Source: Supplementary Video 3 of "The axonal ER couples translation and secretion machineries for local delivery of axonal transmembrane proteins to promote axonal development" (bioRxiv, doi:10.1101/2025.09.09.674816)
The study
The authors use cultured rat hippocampal neurons to ask how transmembrane proteins are made and handled in axons, which contain endoplasmic reticulum (ER).

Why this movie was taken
To watch a releasable cargo in an axon cut off from its cell body. Neurons express RUSH-P180ΔCC-SYT1-mNG: the synaptic protein SYT1 tagged with mNeonGreen is held in the ER by a streptavidin hook on truncated P180, an axon-enriched ER protein; biotin frees it from the hook. The axon was cut near the soma with a 355 nm laser, biotin was added immediately, and distal axon was filmed by spinning-disk confocal. The only signal is SYT1-mNG, shown dark on a light background. Left: overview, scale bar 10 µm. Later in the file, orange and magenta dashed boxes mark two segments enlarged at right in matching frames, scale bar 5 µm. A clock is printed; its units are not given. The matching figure states 20 s intervals for 60 min, the methods 1 min; which applies here is unsure. No other drug is labelled.

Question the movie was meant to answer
What happens to the SYT1 signal in the severed axon over time after biotin, and where?

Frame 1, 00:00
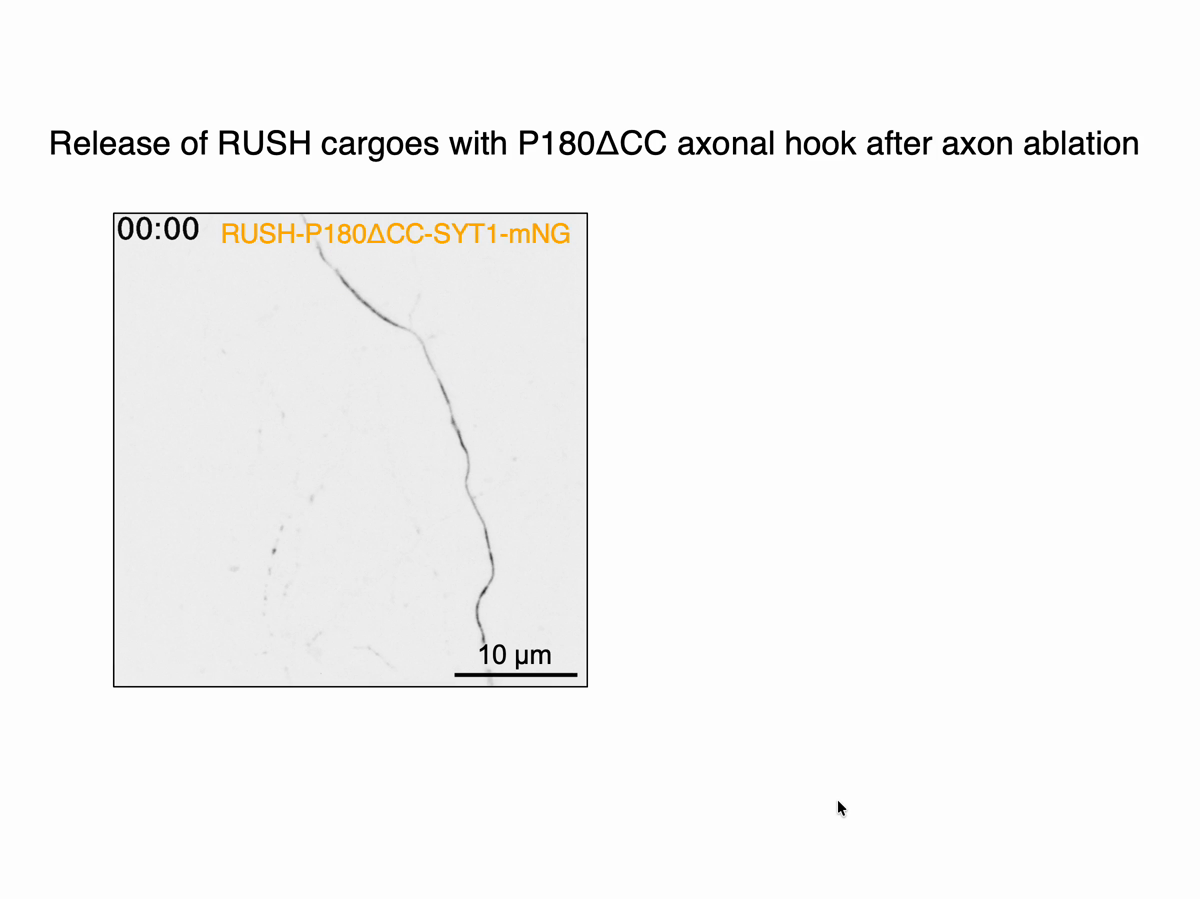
The severed axon still holds its SYT1 in a nearly continuous strand along the shaft, as expected if the cargo is hooked throughout the ER, a network of narrow tubules that normally runs the length of an axon. SYT1 is the calcium sensor of synaptic vesicles. In the conventional route it is inserted into ER membrane, passes through ER exit sites and the Golgi, mostly in the soma, and travels down the axon in carriers moved by kinesin along microtubules. Here the streptavidin hook on truncated P180 retains it in axonal ER until biotin displaces it.

The cut, which lies outside this field, removes resupply from the soma and its Golgi. Any SYT1 that changes compartment from here on must therefore come from cargo already in the axon, and the test is whether axonal ER can export it locally.

At 00:00 biotin has only just been added, and few discrete carriers stand out. The strand is denser in some stretches, probably where ER or hook is more abundant or the axon thicker, though without an ER marker this stays inference. The shaft is unbroken, with no obvious fragmentation from injury. Faint puncta in neighbouring thin processes could be weakly expressing axons or background.

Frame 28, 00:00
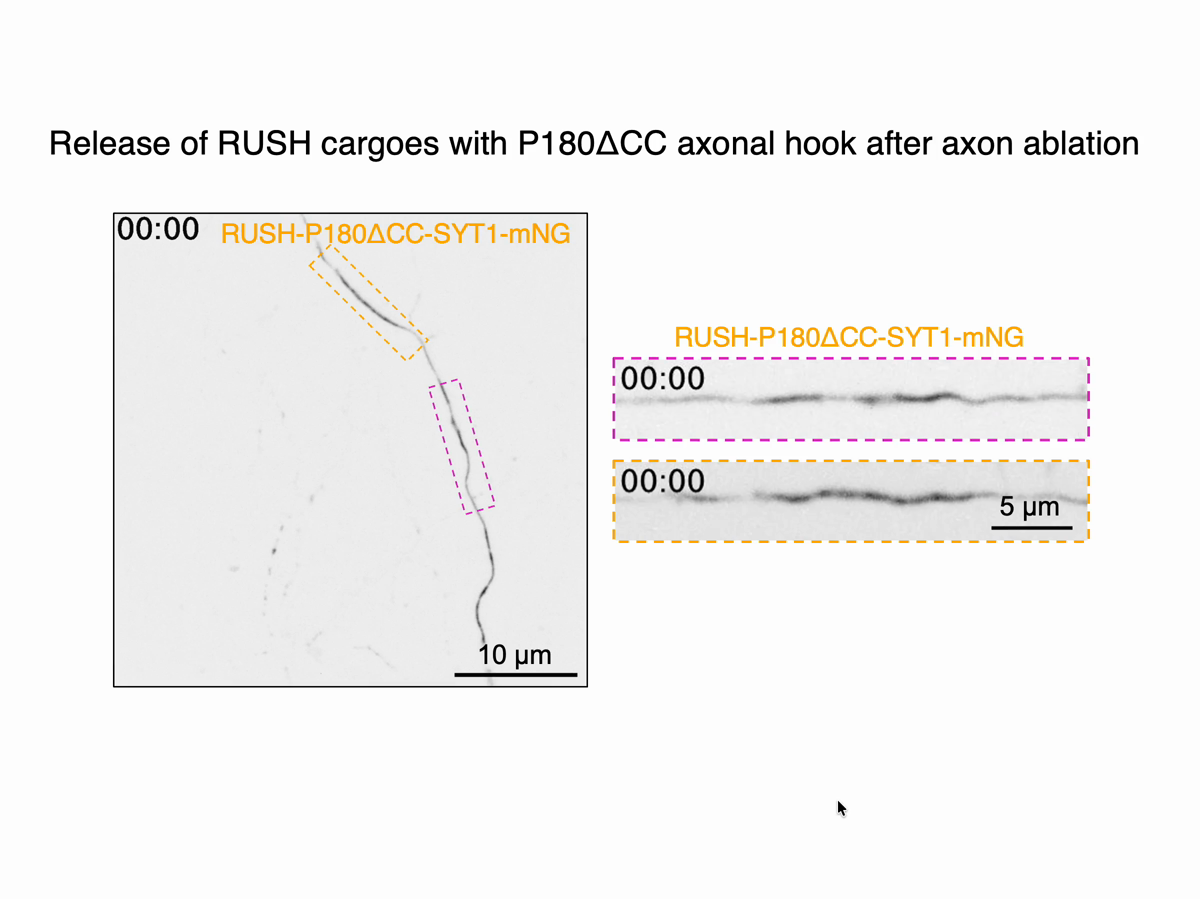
The axon has not moved on from its starting state: the clock still reads 00:00, and the same moment is now shown with two stretches of shaft enlarged. They give a closer look at where SYT1 sits before biotin has had time to act.

In both stretches SYT1 forms a smooth, graded strand rather than separate spots, which supports the earlier reading that the hook holds it along axonal ER and that little has been packaged into carriers. Long dense stretches taper into thin, faint ones. The faint parts may be where only one or two narrow ER tubules run, or where hook is sparse; they need not be breaks in the ER. The two scale bars imply different sizes for the same segments, so I would not measure lengths from them.

If axonal ER exports cargo locally, this strand should lose signal as discrete, possibly mobile, puncta appear.

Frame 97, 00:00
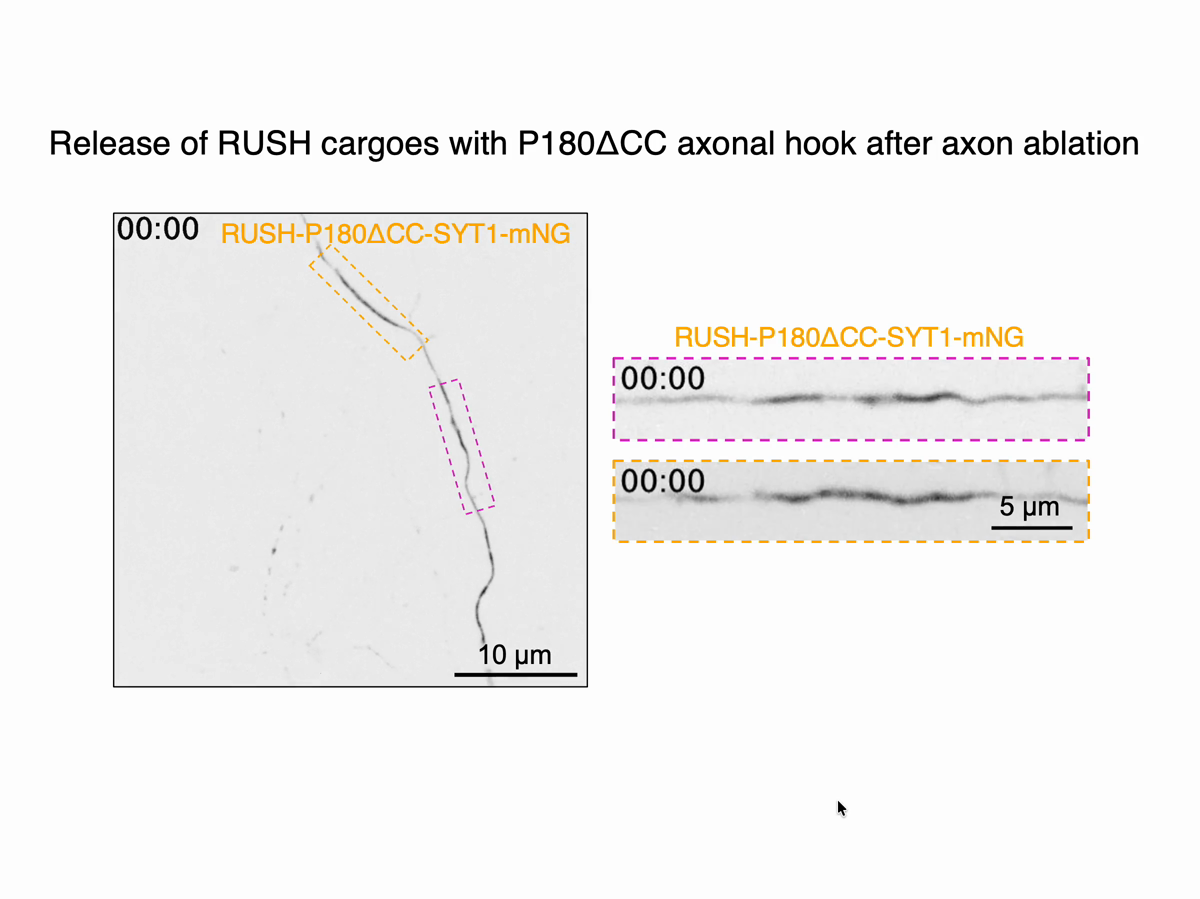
The severed axon has not changed: the clock still reads 00:00, and SYT1 lies along the shaft and in both enlarged stretches exactly as before. This is the same starting moment held on screen, so it cannot be read as SYT1 resisting release or as a lag in ER export. It remains the baseline, with cargo in a graded, largely continuous strand, presumably still hooked in axonal ER.

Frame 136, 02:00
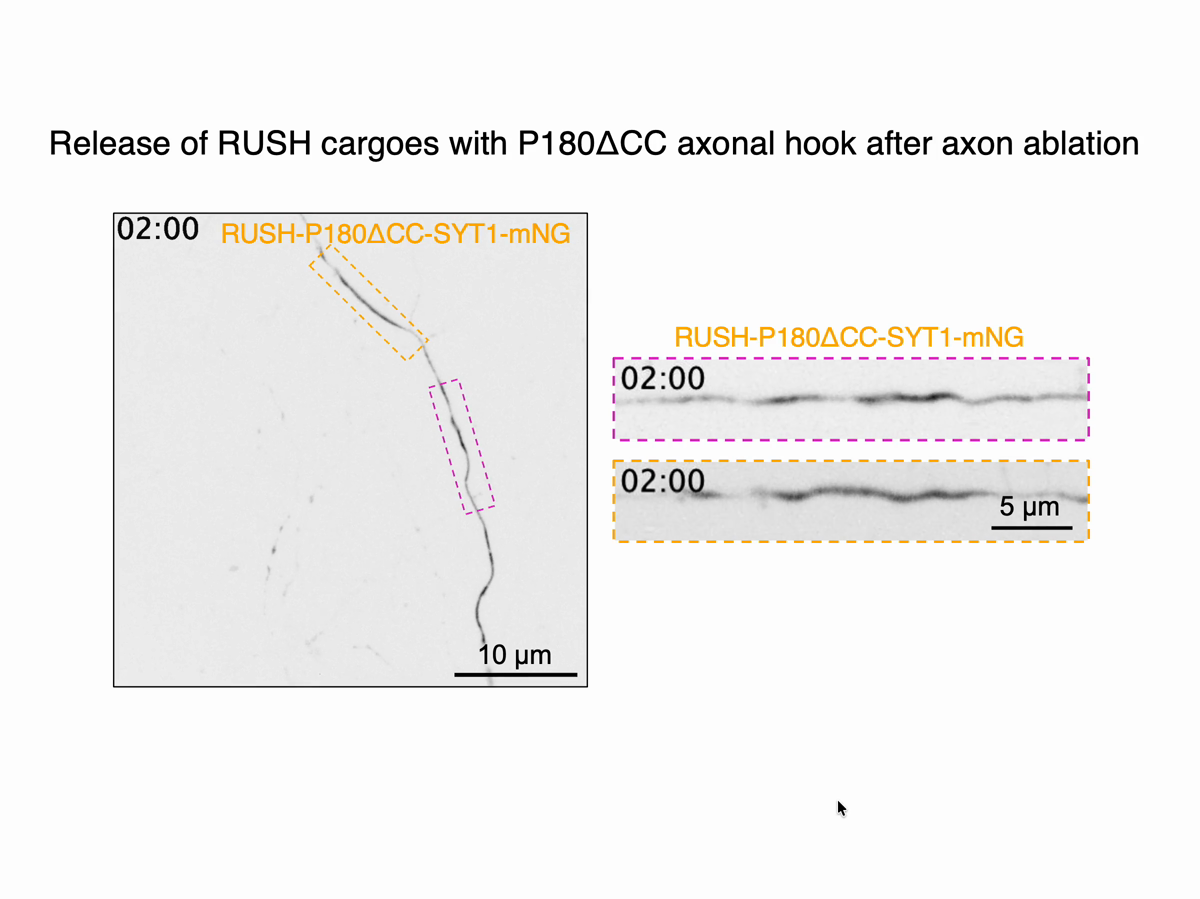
The severed axon is now moving through its first stretch after biotin, and SYT1 still lies in the same graded strand, with no clear puncta budding off or travelling along the shaft. The dense stretches in both enlarged segments hold their places. The thin links between them may look slightly fainter, but the difference is too small to call cargo loss.

This doesn't show that the hook is still closed. Unhooked SYT1 would remain in the same ER membrane until it is gathered at exit sites and packaged, so release itself can be invisible here. In RUSH experiments in other cells, biotin acts quickly, but visible ER exit commonly takes several minutes. Redistribution within the ER could also go unseen if cargo leaves and enters each stretch equally.

The clock advances in steps of 20, which fits minutes and seconds at 20 s intervals; on that reading, two minutes have passed. The shaft remains continuous, without obvious beading or fragmentation from the cut.

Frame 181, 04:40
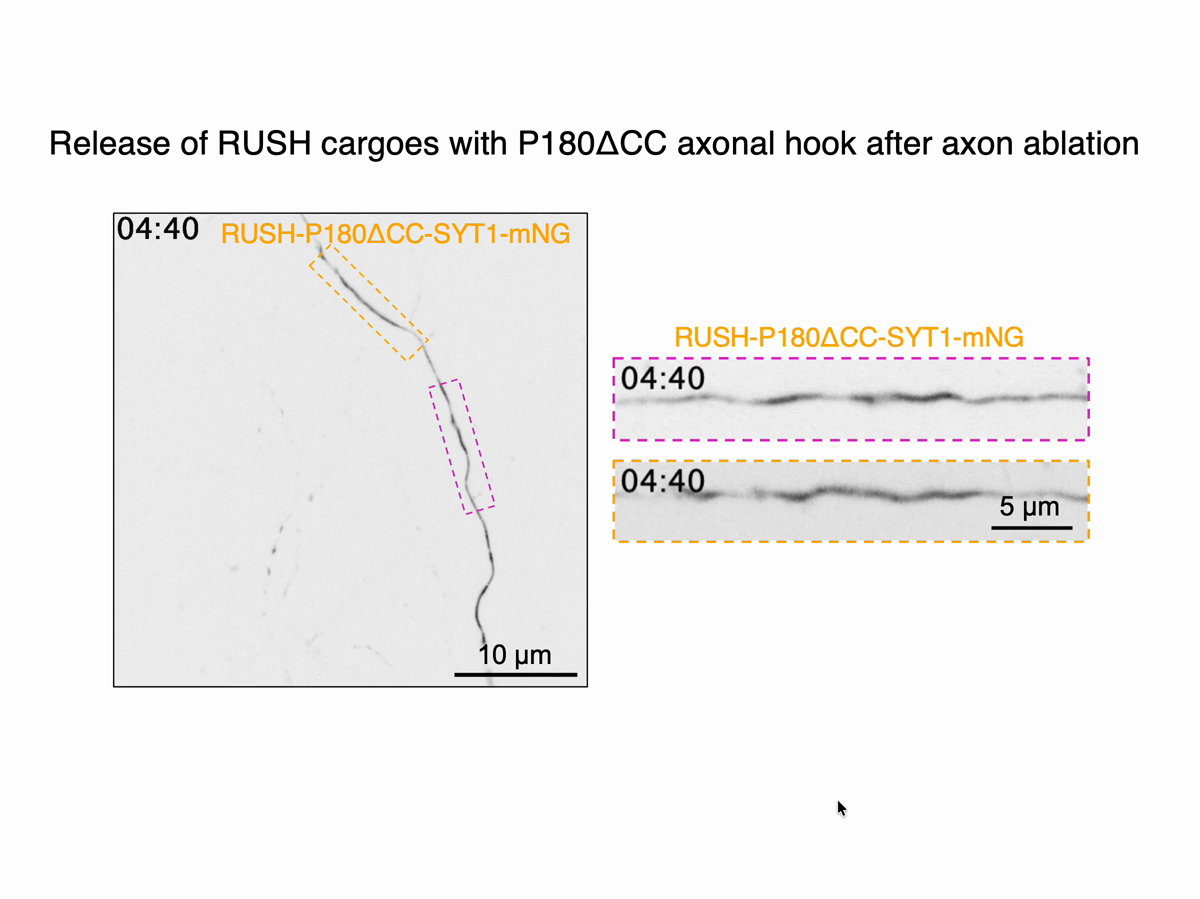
The severed axon still keeps most of its SYT1 in the original strand, and local export is not yet evident almost five minutes after biotin, if the clock reads minutes and seconds. The same dense stretches persist in both enlarged segments, with no punctum that separates from the strand or travels along it. Their outline looks slightly thinner and more uneven, but this is too close to frame-to-frame variation to call packaging, and bleaching or a small focus shift could do the same.

The persistence is informative. Unhooked membrane proteins typically diffuse several micrometres through ER in this time, so patches created only by abundant hook should begin to flatten once cargo is free. Either much SYT1 is still hooked, or these stretches simply contain more ER membrane, which freed cargo would still fill. The signal cannot separate the two.

The shaft also remains continuous, so any early injury response has not visibly broken up the SYT1-containing compartment here.

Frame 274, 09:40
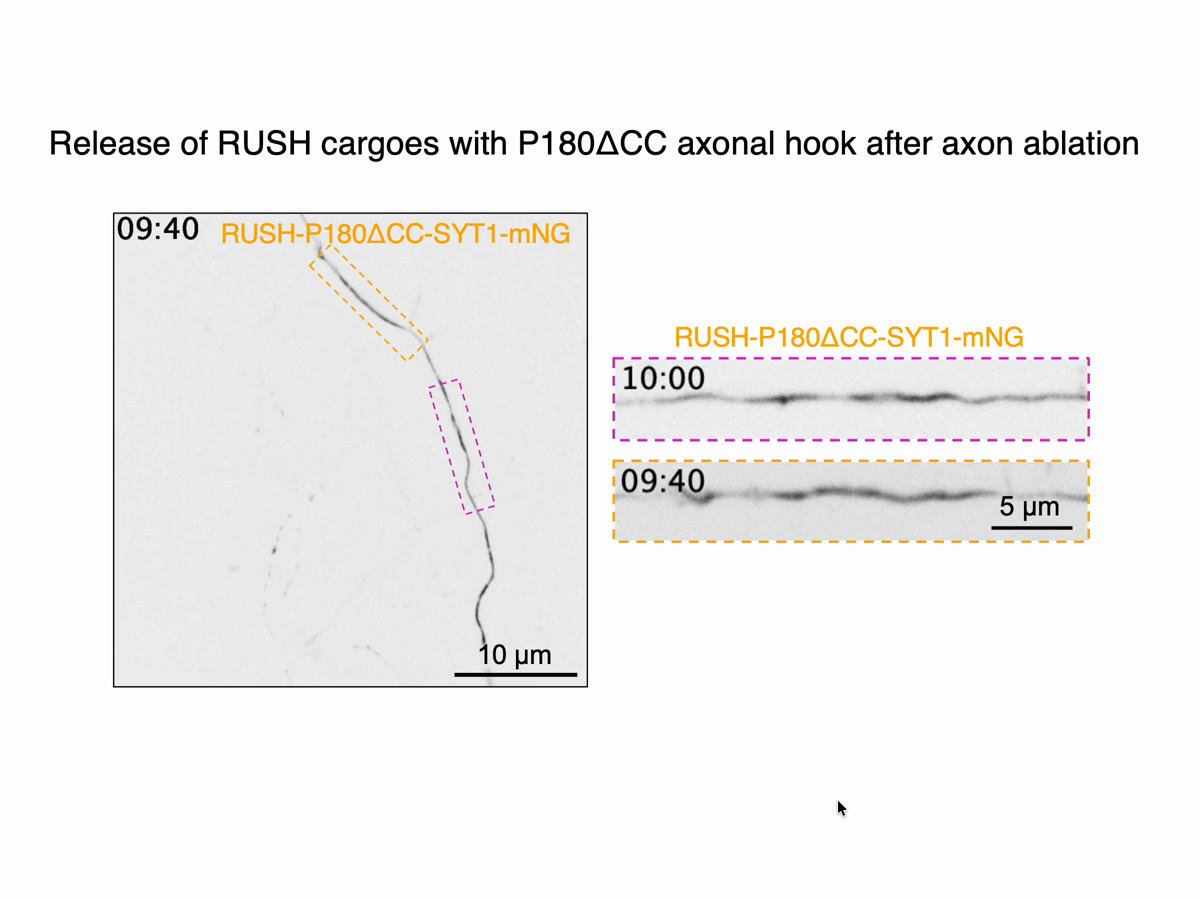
The severed axon now carries some of its SYT1 in discrete moving carriers, which are seen for the first time. A compact punctum appears at 06:40 in the orange segment, near its end away from the magenta one. It has crossed that segment by 07:20, lies in a dense stretch of the magenta segment at 07:40, nears the far end at 08:00 and has passed beyond by 08:40. These positions fall in order along one line, so one carrier explains them best: about 28 µm in two minutes by the overview's bar, or 0.24 µm/s (about twice that by the enlargements' bar). That is far too fast for drift and fits a motor on microtubules, probably with pauses between time points.

A second carrier follows the same route. It is in the orange segment at 08:40 and 09:00, enters the magenta segment at 09:20, and sits within a dense stretch there at 09:40-10:00. Both move from the orange segment toward and past the magenta one. In uncut axons, SYT1 released in the soma mostly travels away from it [PMC9894587], so this is probably outward transport, but the soma side is not marked here.

Onset several minutes after biotin fits local ER export, since the soma can no longer supply new carriers. Both could still have formed outside this field, or be endosomes holding SYT1 that escaped the hook earlier. The strand itself loses no obvious signal, so any export so far is a small fraction.

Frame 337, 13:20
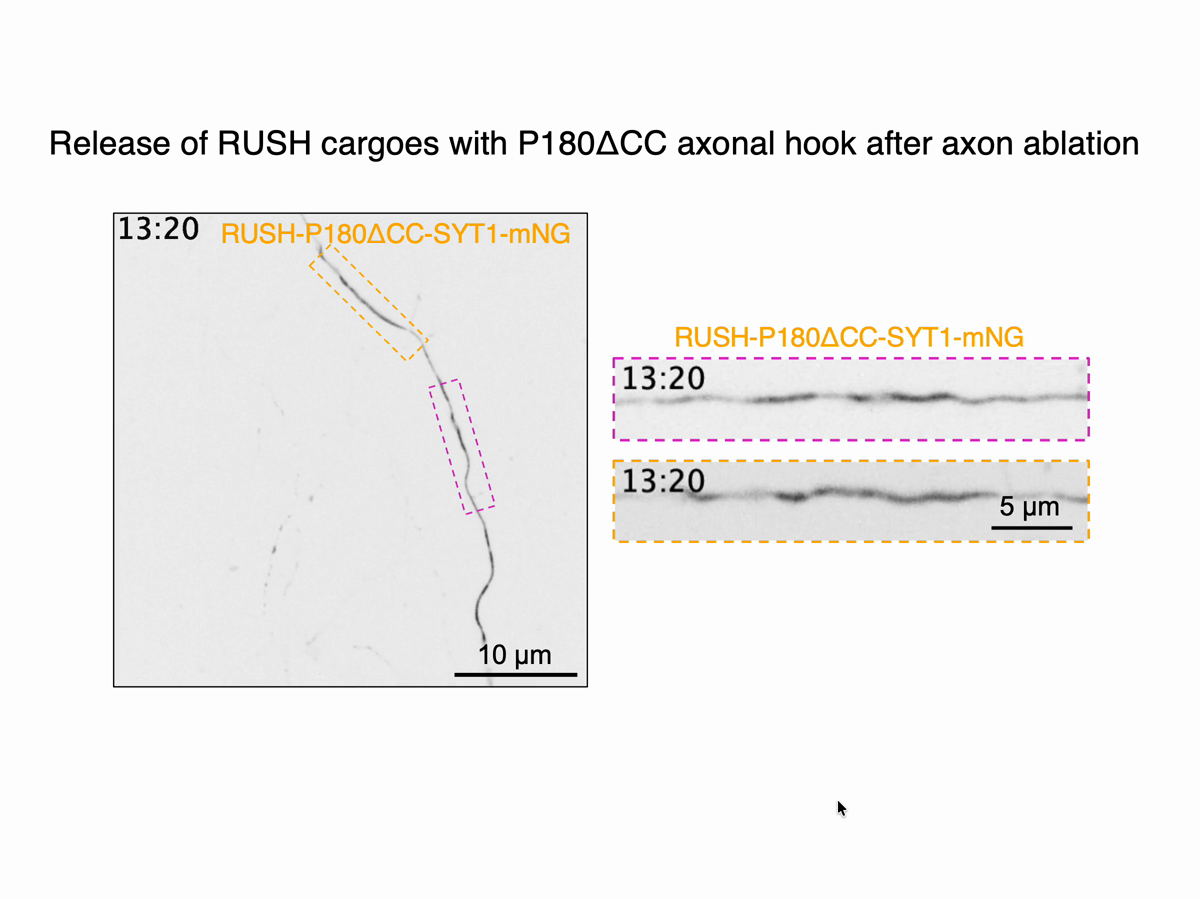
The severed axon completes its second carrier run and then falls quiet, so SYT1 transport is occasional and most cargo stays in the ER-like strand. The punctum that sat in a dense magenta stretch at 10:00 is at the far end of the next one at 10:20, near the end of the segment at 10:40, beyond it at 11:00, and farther along still at 11:20, where it pauses. From its first sighting at 08:40 it covers about 32 µm in 160 s, or 0.2 µm/s by the overview's bar. It keeps the direction of the first carrier, with a pause in the magenta segment. Pausing and resuming on one line is how motor-driven vesicles behave, and makes two unrelated puncta unlikely. No further carrier crosses either segment by 13:20.

In the orange segment, the end of the main stretch away from the magenta segment is a compact dense spot by 12:20 and stays in place to 13:20. It could be a paused carrier, cargo gathering at an ER exit site, or a local ER thickening; because that end of the strand was already dense earlier, thickening is the simplest reading. Neither segment shows clear depletion, and the shaft remains continuous.

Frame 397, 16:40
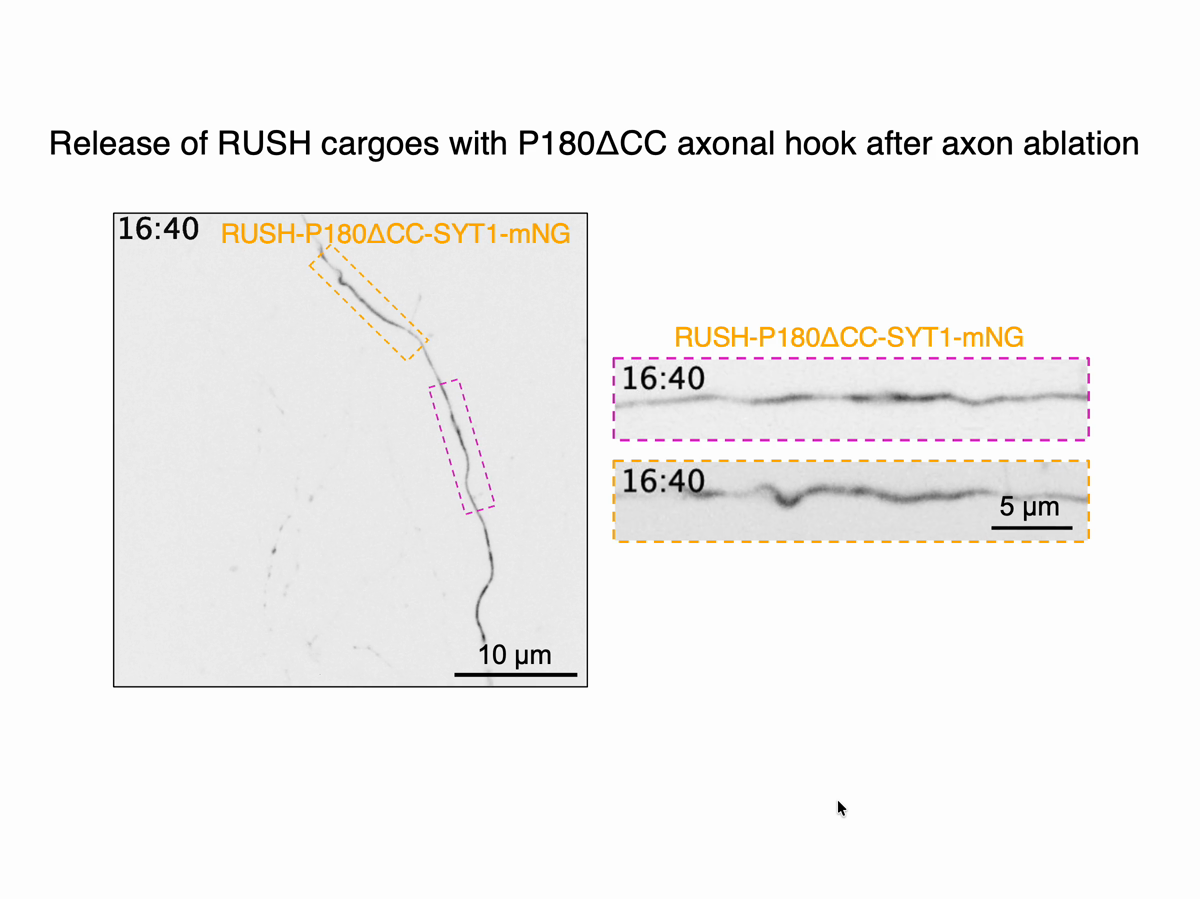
The severed axon still holds most of its SYT1 in the strand, but in the orange segment that strand is now buckling. The dense spot at one end of the main stretch stays put through 15:40, begins to sag off the axon's line by 16:00, and by 16:40 is a sharp kink with the strand continuous through it. This makes a paused carrier less likely than I allowed earlier: the spot is more probably part of the ER-like strand, perhaps already curving.

With SYT1 as the only signal, I can't tell whether the whole shaft is bending, perhaps as tension changes after the cut, or whether ER is looping inside a local swelling. Either could be an early injury response, but uncut axons also move and swell locally. It is not evidence of export.

The magenta segment keeps its dense stretches, with no clear new carrier or depletion, so export remains limited at the moments sampled. I see no break in the strand.

